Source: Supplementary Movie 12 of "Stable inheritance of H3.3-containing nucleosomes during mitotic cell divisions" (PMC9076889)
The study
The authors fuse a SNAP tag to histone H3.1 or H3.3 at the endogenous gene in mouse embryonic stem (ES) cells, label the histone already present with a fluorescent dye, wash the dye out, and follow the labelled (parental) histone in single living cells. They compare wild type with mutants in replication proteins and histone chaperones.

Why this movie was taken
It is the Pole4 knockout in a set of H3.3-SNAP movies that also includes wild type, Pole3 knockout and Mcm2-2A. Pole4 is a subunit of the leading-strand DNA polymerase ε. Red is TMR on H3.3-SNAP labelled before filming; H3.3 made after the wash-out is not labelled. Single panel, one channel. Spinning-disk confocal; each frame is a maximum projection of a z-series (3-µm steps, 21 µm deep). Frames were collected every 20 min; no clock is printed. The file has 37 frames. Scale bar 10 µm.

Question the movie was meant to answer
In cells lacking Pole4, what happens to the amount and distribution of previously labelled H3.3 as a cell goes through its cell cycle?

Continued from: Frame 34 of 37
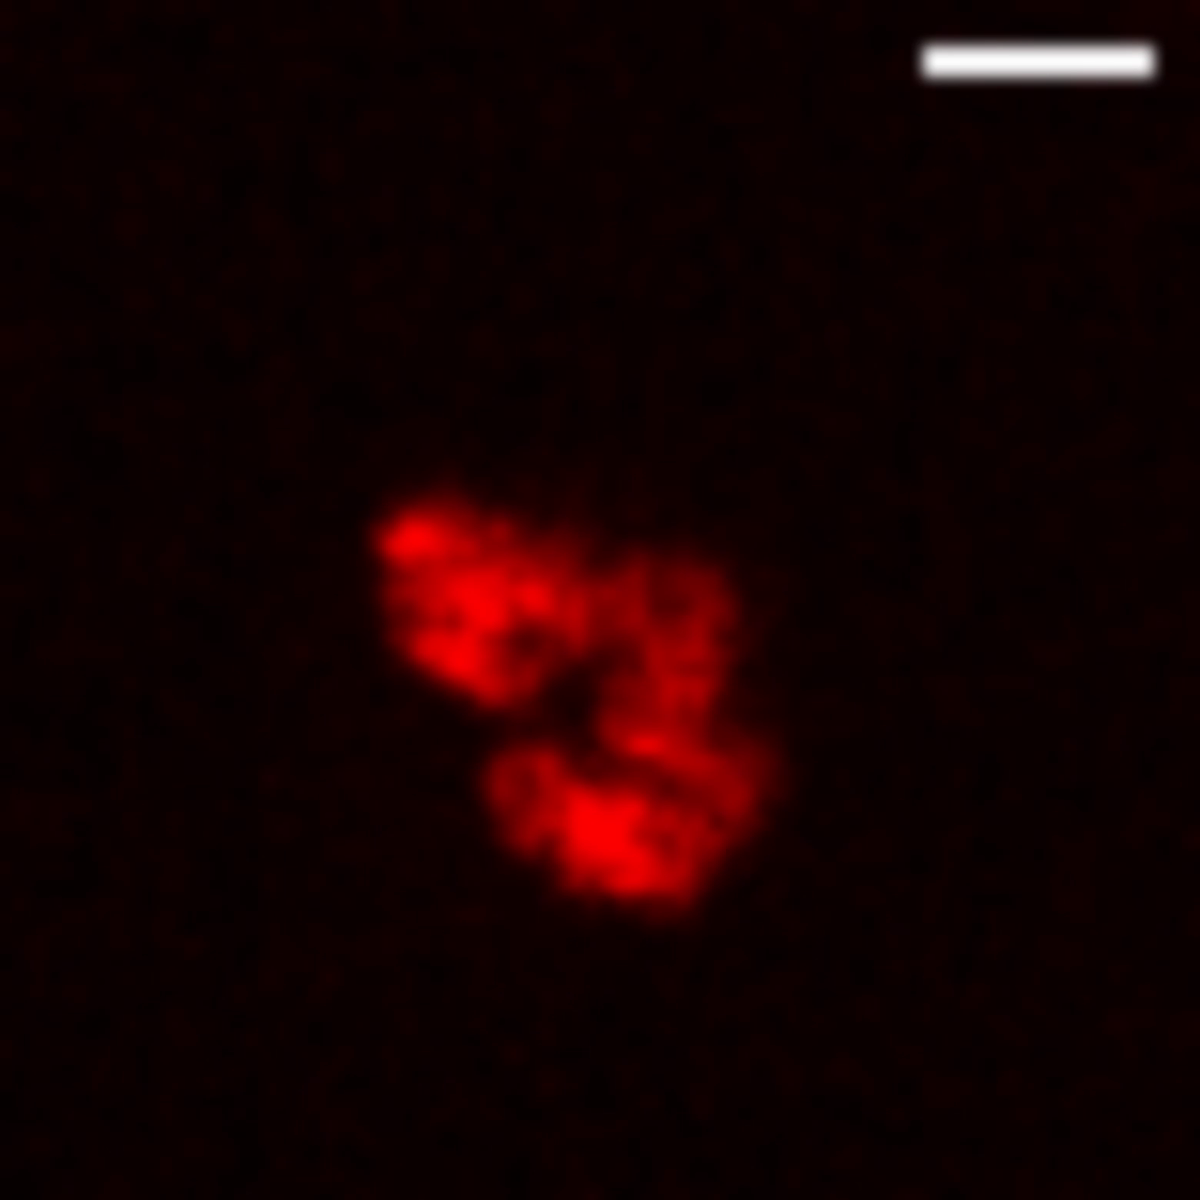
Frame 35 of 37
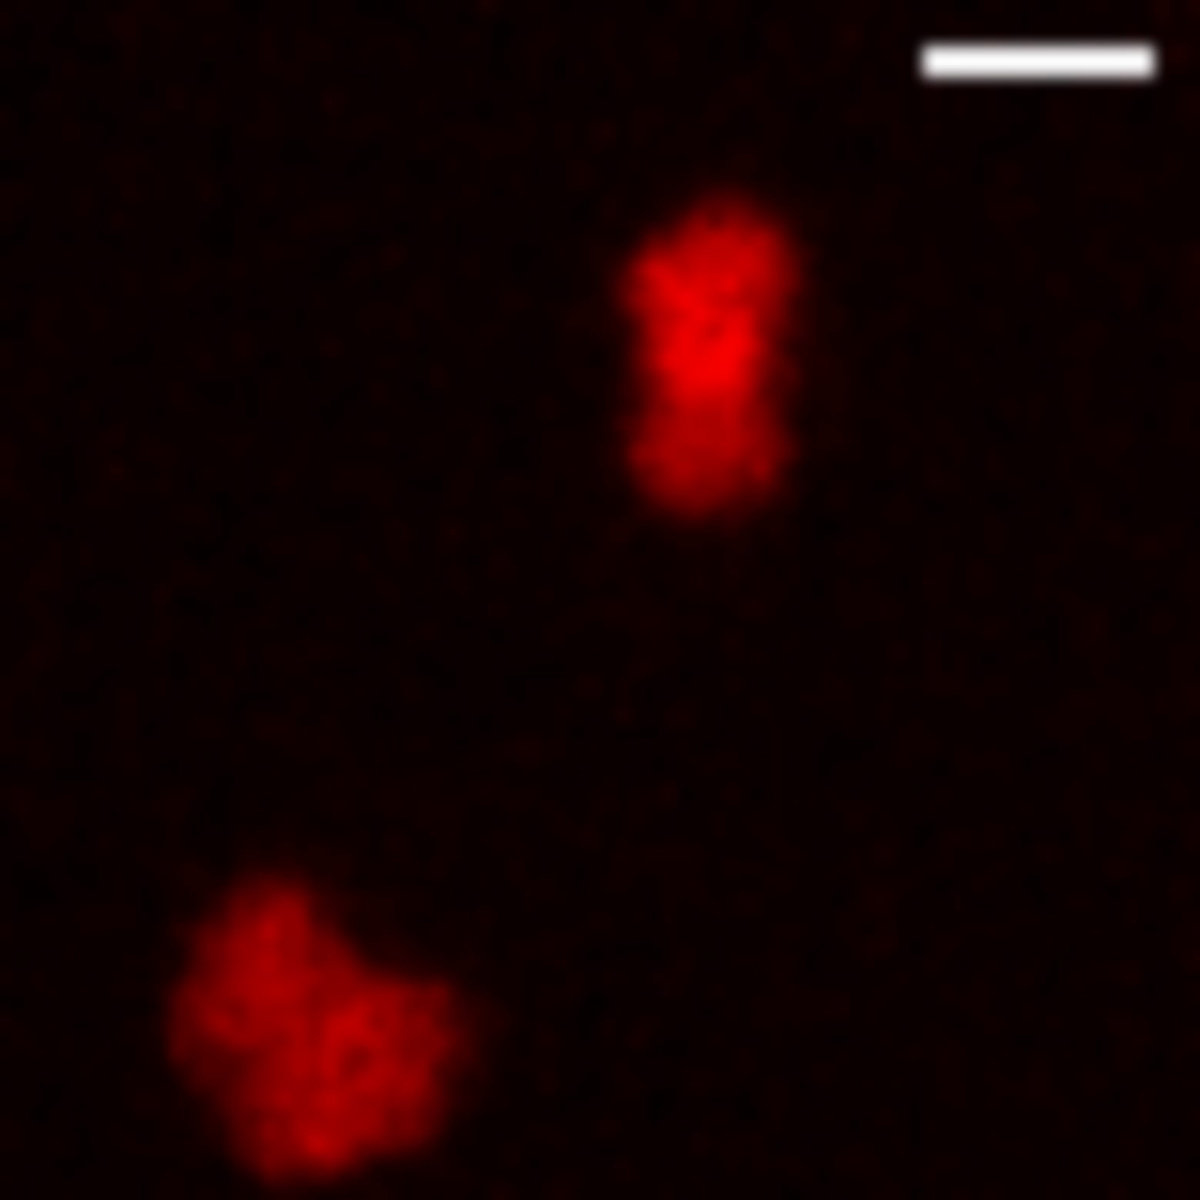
The cell has most likely divided its chromosomes, and parental H3.3 has gone with them to two daughters by 11 h 20 min. The mitotic figure is gone, replaced by two separate labelled masses about 35 µm apart whose midpoint lies within about 3 µm of its former position. Together the two masses carry the same summed label as the mitotic figure did, and each holds close to half of it. That is strong support for sisters, though with one 20-min step a neighbour entering the field cannot be fully excluded.

The line between the sisters runs about 70° to the long axis of the earlier figure, as expected if that figure was a forming metaphase plate or ring lying across the spindle; its two bright masses were therefore probably not separating chromosome sets. Such wide separation within 20 minutes probably combines anaphase movement with the daughters spreading apart after or during cytokinesis.

One daughter's chromatin is still a compact, bright bar; the other is broader, dimmer and mottled, perhaps decondensing, or seen more face-on. Their summed label is nearly equal, so the difference is one of compaction or orientation, not of inheritance. Without Pole4, old H3.3 thus persists through mitosis. Sister chromatids segregate without regard to leading or lagging strand across the genome, so strand bias would probably stay hidden in these totals.

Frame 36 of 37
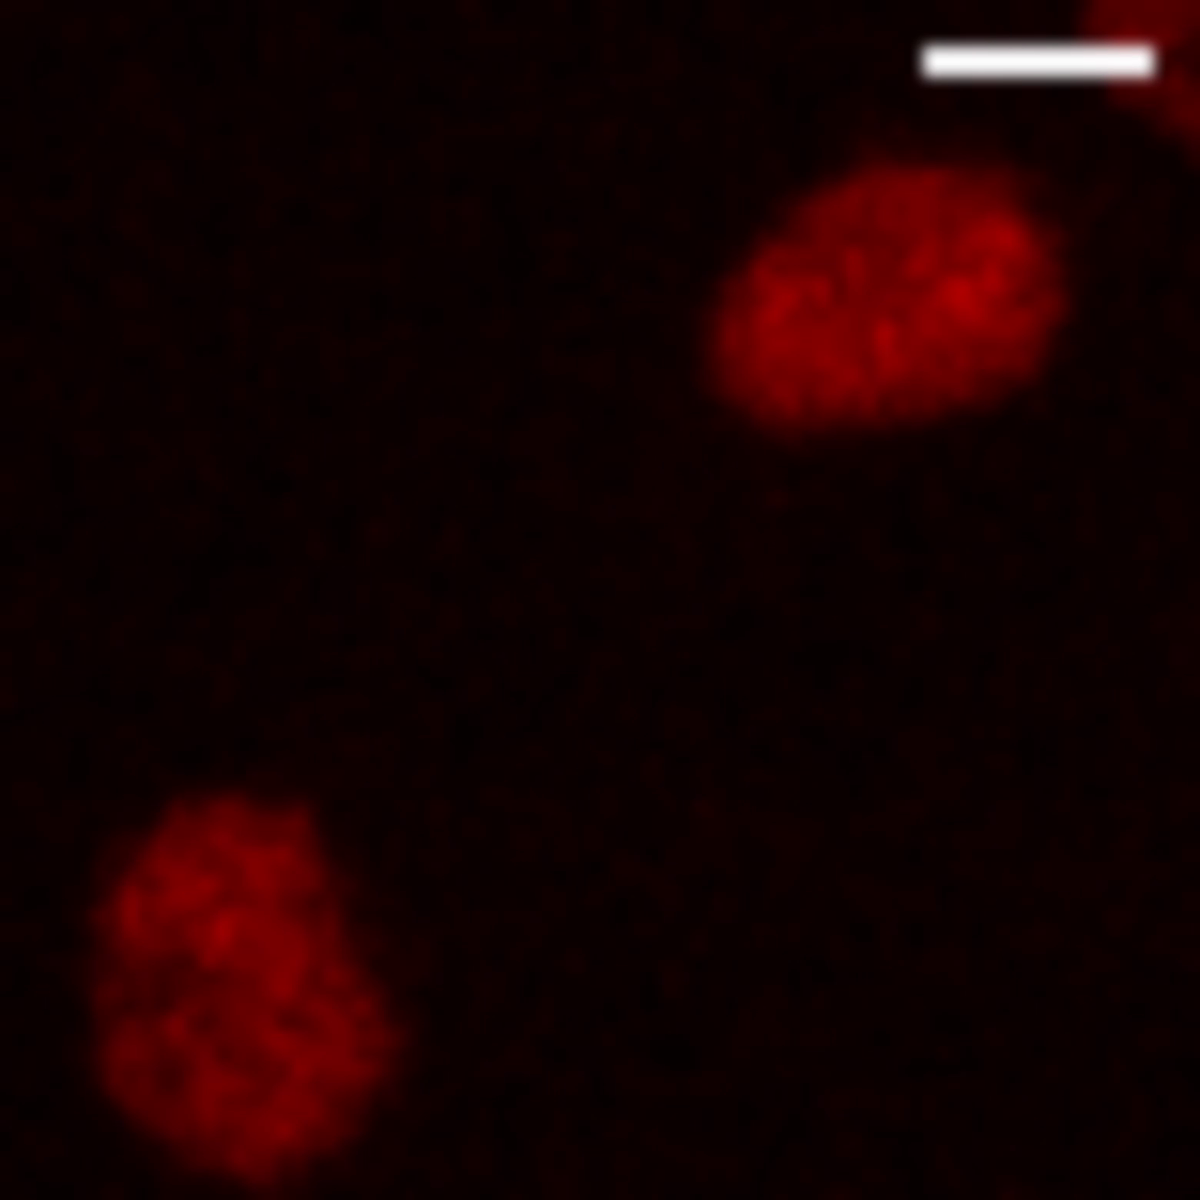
Both daughters are most likely decondensing their chromosomes and rebuilding interphase nuclei, entering G1 at about 11 h 40 min. The compact bar has opened into a mottled oval about 16 by 11 µm, and its lobed sister has become a longer oval of about 17 by 12 µm. Matching stages strengthen the case that they are sisters. Neither yet shows a large nucleolar region like the mother's, as expected while nucleoli reassemble.

Parental H3.3 is now more alike in brightness in the two nuclei, so their earlier difference mainly reflected compaction or orientation. The label summed over each nucleus differs by only about 2%, so inheritance was close to equal. The bar's dimming follows from the same label spreading through about 1.7 times the area, with no fall in its sum; it does not show eviction. Little label appears in the cytoplasm, so most old H3.3 stays with chromatin without Pole4.

The sisters are now about 42 µm apart. The former bar moves about 8 µm and its sister about half that, away from each other, so shared drift cannot explain the separation; the daughters are probably crawling or being pushed apart.

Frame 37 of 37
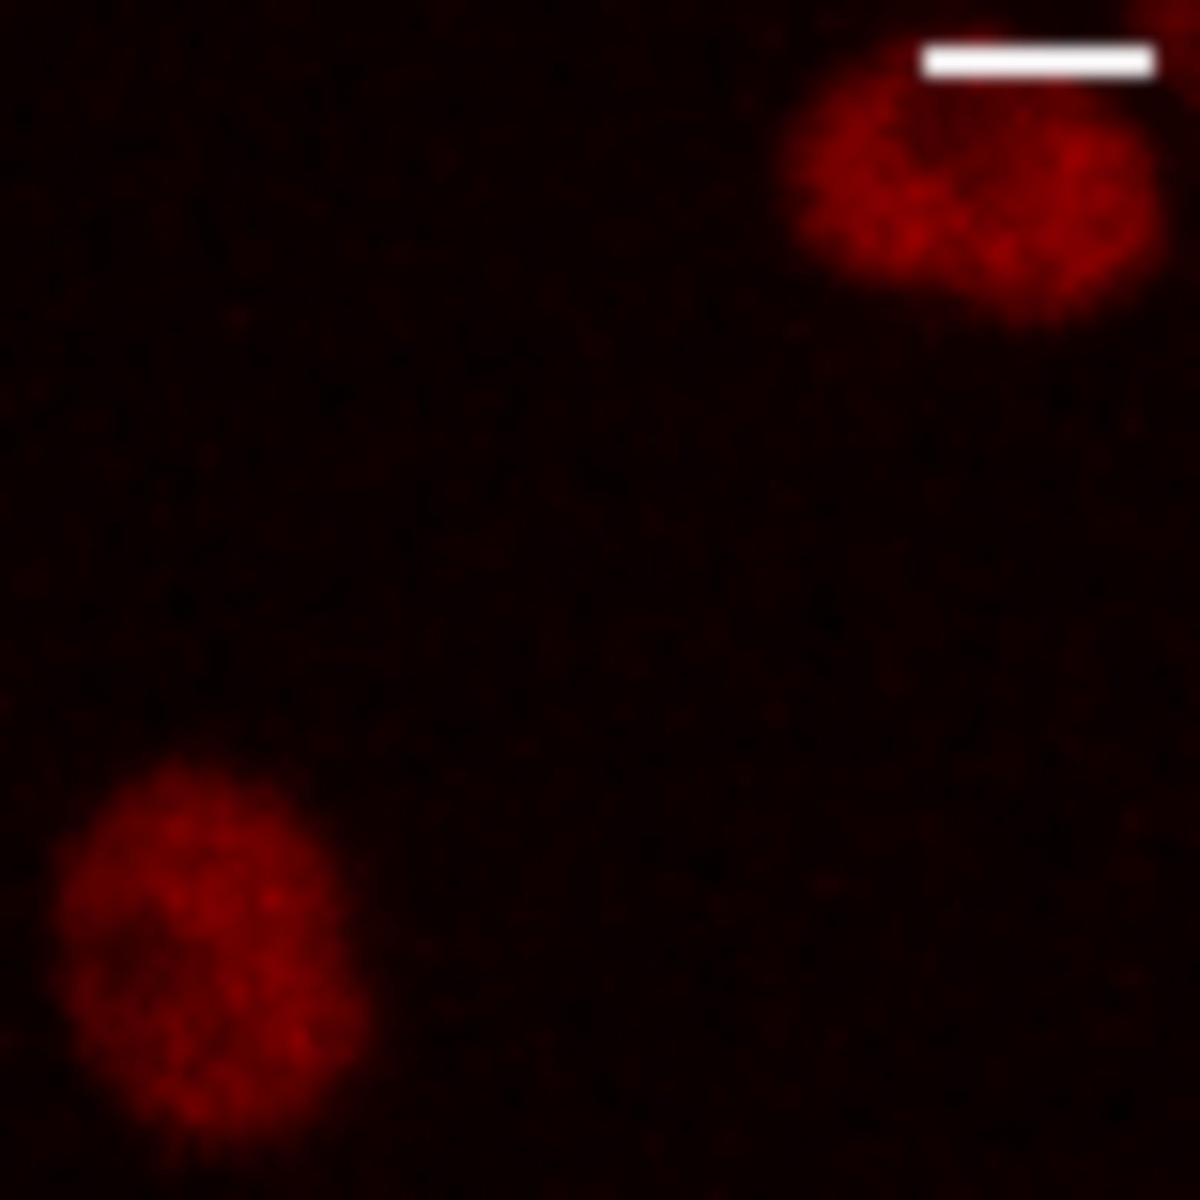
The two daughters are settling into early G1 at 12 h, with their nuclei expanding and nucleoli probably re-forming. One nucleus enlarges only slightly and the other clearly, so both now measure about 17 by 13 µm, and a broader label-poor region stands out in each, off-centre in one and near the edge in the other. Ribosomal RNA genes resume transcription after mitosis and rebuild nucleoli, which would push chromatin aside in this way. The matching changes further support sisterhood.

Parental H3.3 remains finely mottled and similar in the two daughters, each still holding about half of the total. The slight dimming fits the same label spreading through larger nuclei, so it need not mean eviction. The sisters are now about 48 µm apart, one moving 6–7 µm and the other 2 µm, which suggests continued crawling or pushing.

This Pole4-null cell therefore carried much of its old H3.3 through division and shared it almost equally; together the daughters hold at least 80% of the label seen at the start. Whether it lost more than wild type needs depth-summed intensities, bleaching correction and many cells.

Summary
Parental H3.3 sits in nucleosomes, where turnover can evict it at any cell-cycle stage and replication forks must dismantle and re-deposit it. With the dye washed out, it can be retained, moved, shared or lost, but not replenished. This Pole4-null cell was in interphase from 0 h to about 10 h 40 min, with finely mottled label throughout chromatin except in probable nucleoli. Its nucleus widened from about 18 to 21 µm, deformed and recovered, and rocked: it turned about 120° one way by 4 h 40 min, then back by about the same angle by 6 h 40 min. Mean label fell by about 30% over interphase, but label summed over the widening nucleus fell by only about 10–12% by 10 h 20 min. Replication probably occurred but was never marked. By 11 h the chromatin had condensed into a broken, ring-like mitotic figure, concentrating its label without adding to it. By 11 h 20 min two labelled masses, most likely sisters, lay about 35 µm apart, together holding as much label as the mitotic figure. They decondensed, and by 12 h had oval early-G1 nuclei, similar in label, with nucleoli probably re-forming and about 48 µm between them.

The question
The movie answers it partly. Without Pole4, this cell keeps most of its parental H3.3 through a long interphase (frames 1–33), carries it on mitotic chromosomes (frame 34) and passes it to two probable daughters in nearly equal amounts (frames 35–37), which together hold about 80–85% of the starting label. The label stays chromatin-wide rather than collecting in one region. Most of the dimming is spreading through a wider nucleus; the small remaining fall could be eviction, bleaching or projection error. In the companion H3.3 movies measured the same way, two wild-type cells end with about 87% and just over 100% of their starting label, and a Pole3-null cell with about 77%, so this cell does not stand clearly apart from wild type. That fits other work in which POLE4 loss alone mainly reroutes old histones rather than losing them (PMC11837984). Single cells and maximum projections cannot show a modest difference, sisterhood is inferred across one 20-min gap, and strand-specific transfer is invisible here.

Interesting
First, the nucleus rocks rather than spins: it turns about 120° between frames 4 and 15, reverses, pauses between frames 17 and 18, and is back near its starting tilt by frames 19–21. Opposing motor pulls on the envelope, an elastic tether, or turning of the whole cell could cause this. I am fairly sure of the rotation and its reversal, not of the source. Imaging envelope and cell membrane together, with brief dynein inhibition, would separate these.

Second, the probable sisters lie 35 µm apart within 20 min and reach about 48 µm by frame 37. This could mean weak adhesion between daughters followed by crawling. It need not be a knockout effect: among the companion movies one wild-type pair lies 23 then 29 µm apart and a Pole3-null pair 28 then 38 µm, while another wild-type pair stays side by side. Filming every 1–2 min with membrane and E-cadherin markers, in many cells of each genotype, would test it.

Third, the mitotic figure in frame 34 has two dense masses joined by an arc. Its long axis lies about 70° to the later division axis, so a tilted prometaphase ring or forming plate is likeliest, but misaligned chromosomes after replication stress are possible. Irregular clumps and off-plate chromosomes also appear in the companion wild-type mitoses, so my confidence in abnormality is low. Spindle-pole and kinetochore markers across many knockout and wild-type divisions would show whether it recurs.

